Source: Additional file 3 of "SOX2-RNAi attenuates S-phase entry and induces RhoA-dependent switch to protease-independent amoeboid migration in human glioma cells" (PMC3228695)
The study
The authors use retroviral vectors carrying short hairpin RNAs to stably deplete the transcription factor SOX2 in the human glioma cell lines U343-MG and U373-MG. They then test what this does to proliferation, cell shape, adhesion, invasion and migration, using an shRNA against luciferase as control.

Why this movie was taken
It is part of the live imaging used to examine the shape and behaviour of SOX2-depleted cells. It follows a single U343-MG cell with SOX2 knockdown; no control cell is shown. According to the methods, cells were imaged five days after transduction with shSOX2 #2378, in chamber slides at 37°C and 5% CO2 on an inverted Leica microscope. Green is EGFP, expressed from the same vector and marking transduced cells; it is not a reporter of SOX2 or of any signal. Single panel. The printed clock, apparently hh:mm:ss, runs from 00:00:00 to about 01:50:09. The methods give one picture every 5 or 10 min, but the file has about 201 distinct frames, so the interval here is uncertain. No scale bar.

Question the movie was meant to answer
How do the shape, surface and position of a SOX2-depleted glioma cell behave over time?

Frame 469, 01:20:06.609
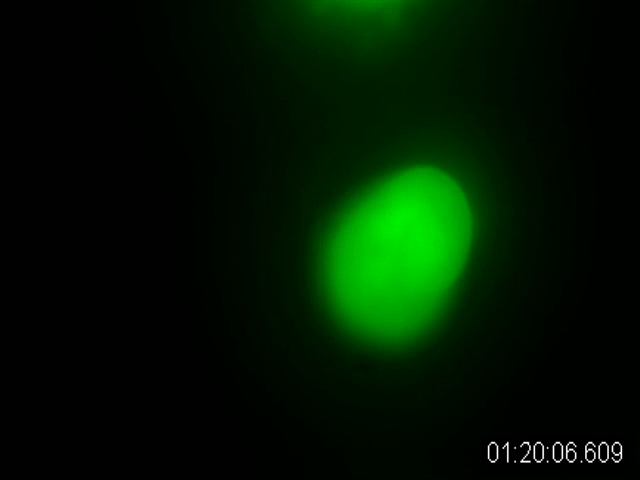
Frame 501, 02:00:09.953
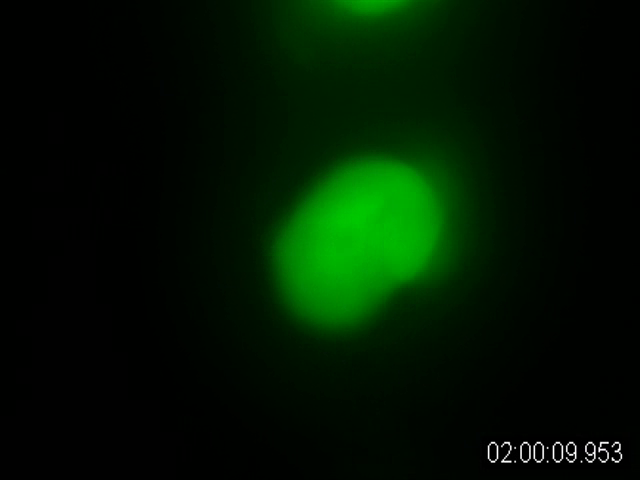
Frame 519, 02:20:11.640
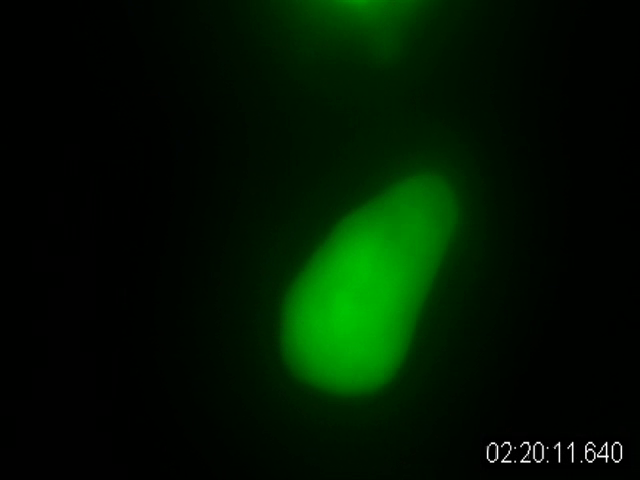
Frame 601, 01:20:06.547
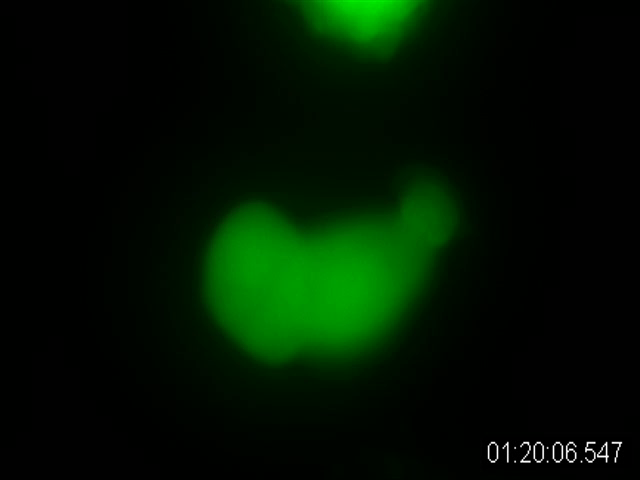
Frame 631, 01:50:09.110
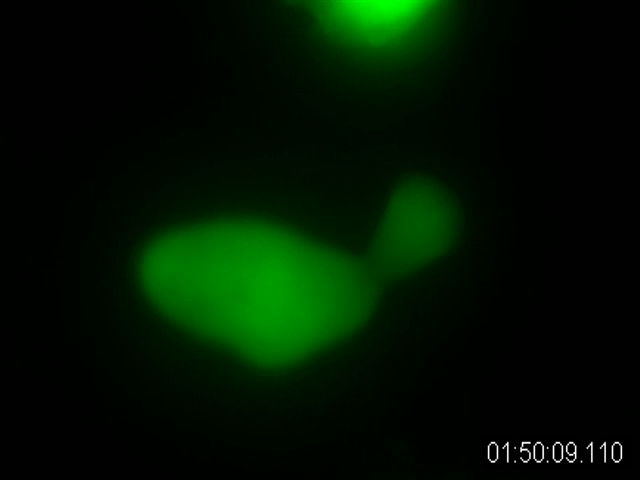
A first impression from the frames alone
A long-lived bulb stays in place while its brightness changes and the body moves off. Seen: a knob is present at that end at every reading through the first 80 min of the last recording, unlike earlier blebs that were gone within one or two readings. By the last frames it is a rounded bulb on a narrow, still EGFP-containing neck, with the main body displaced sideways. Its brightness relative to the body changes between readings. Known: some amoeboid cells carry a uropod-like rear rich in cortex-linking proteins, and blebs can be refilled through a neck. Inference: the bulb could be an adhesive rear, a bleb that cannot retract, or cytoplasm about to be shed. Focus and thickness can also change its brightness.

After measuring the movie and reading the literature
Crawling glioma cell keeps a small trailing bulb
In the last recording of one SOX2-depleted glioma cell, one end stays roughly in place as a small bulb while the body swings and moves off; the bulb necks, merges back into the cell and necks again, but whether it grips anything was not tested.

First, what could not be tested: there is no adhesion marker, no live ezrin or CD44, no bleaching across the neck and no control movie. Cause and mechanism are therefore open, and all claims below concern one cell, with one partial repeat.

After hours of blebbing and rounding, the cell stretches and crawls. The movie holds 76 pictures 10 min apart. In the 12 readings of the last recording a distinct bulb is seen at 11. At 100 min, a reading missing from the first reader's list, it has merged into a broad lobe; at 110 min it is back on a narrow neck. The waist is 39 px at 90 min, absent at 100 min and 31 px at 110 min, with threshold-dependent widths.

From 40 to 110 min the bulb's outer edge stays within 13 px while the body's centre moves about 120 px. Three measurements limit this. In the first 40 min the edge retracts about 22 px. Much of the body's movement is a sideways swing; the distance from the bulb grows only by about 65 px. And that gain falls entirely between the last two readings, after the body had come back at 100 min. Brightness changes are real in the pixels, but the 20-30 min drop comes with refocusing, and EGFP in the neck was not corrected for blur.

Of four cells with a knob or tail that I picked by eye, two fit. In Additional file 2 a central cell's knob moves at most about 12 px over 70 min while its core moves about 29 px. Against this, another cell there has a tail that swings and later lies apart, and the cell of Additional file 4 has only changing tails.

A weakly attached trailing end, open to the cytoplasm, is my best guess at about 50%. A bleb that cannot retract, shedding to come, or snagging on something unlabelled remain possible.

The paper's legend speaks of a single protrusion 'in the direction of movement', and its fixed cells show one ezrin/CD44 pole. The lasting bulb is at the end the body leaves, but the legend may mean the other lobe. Reviews already place ezrin-rich uropod-like structures at the rear of amoeboid cancer cells. What is left as new is a glioma example in which the bulb merges and necks again, seen once.

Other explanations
1) Bleb that cannot retract, not attached (about 20%). For: round and dimmer than the body; no adhesion evidence. Against: edge fixed for 70 min, skirt beyond it.
2) Cytoplasm about to be shed (about 10-15%). For: neck narrow at the last reading; an S2 tail ends up looking separate. Against: the 90 min neck re-opened at 100 min. The movie stops too soon.
3) Caught on or pressed against unlabelled material or a non-green cell (about 10-15%). Cannot be separated without transmitted light.
4) Focus or projection only (about 5%): explains part of the brightness change and the sharp rim at 0-20 min, not the neck or fixed edge.
5) Stage drift: not seen in S2; not directly testable here.

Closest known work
Nearest paper opened: PMC5423224 (search-term passages), a review: rounded-amoeboid cancer cells carry an ezrin-rich uropod-like structure at the rear, citing Lorentzen et al. 2011, which I could not open. Same: a lasting rear pole in a blebbing, contractile cancer cell. Left as new: one glioma cell, with a bulb that necks, merges and necks again.
PMC9337749 (search-term passages): review; ezrin at the rear of Walker carcinosarcoma, melanoma and zebrafish cells; some large leading blebs do not retract. No necked rear bulb in the passages read.
PMC3228695 (source, opened): ezrin/CD44 pole in these cell lines, assigned to the front.
Abstracts only: PMC4328143 (stable-bleb migration; the balloon is the cell shape), PMC8253594 (leader bleb; there the bleb leads), PMC12456409 (CD44 and RhoA in dendritic-cell uropod contraction).

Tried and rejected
Difference-of-Gaussians peaks were noisy, jumping between rim and centre, so the edge projection was preferred. Threshold 60 loses the 110 min bulb. Brightness alone was rejected as evidence of flow because of the refocusing. An anchor dating from the rounded stage was rejected: the up-right edge drifts from 233 to 190 over frames 419-523. My earlier wording that the body moves 120 px 'away' and that the S2 tip stays within 7 px was too strong and is corrected here. Subtraction of blur at the neck and scoring of all S2 cells were not done; the call limit was reached.

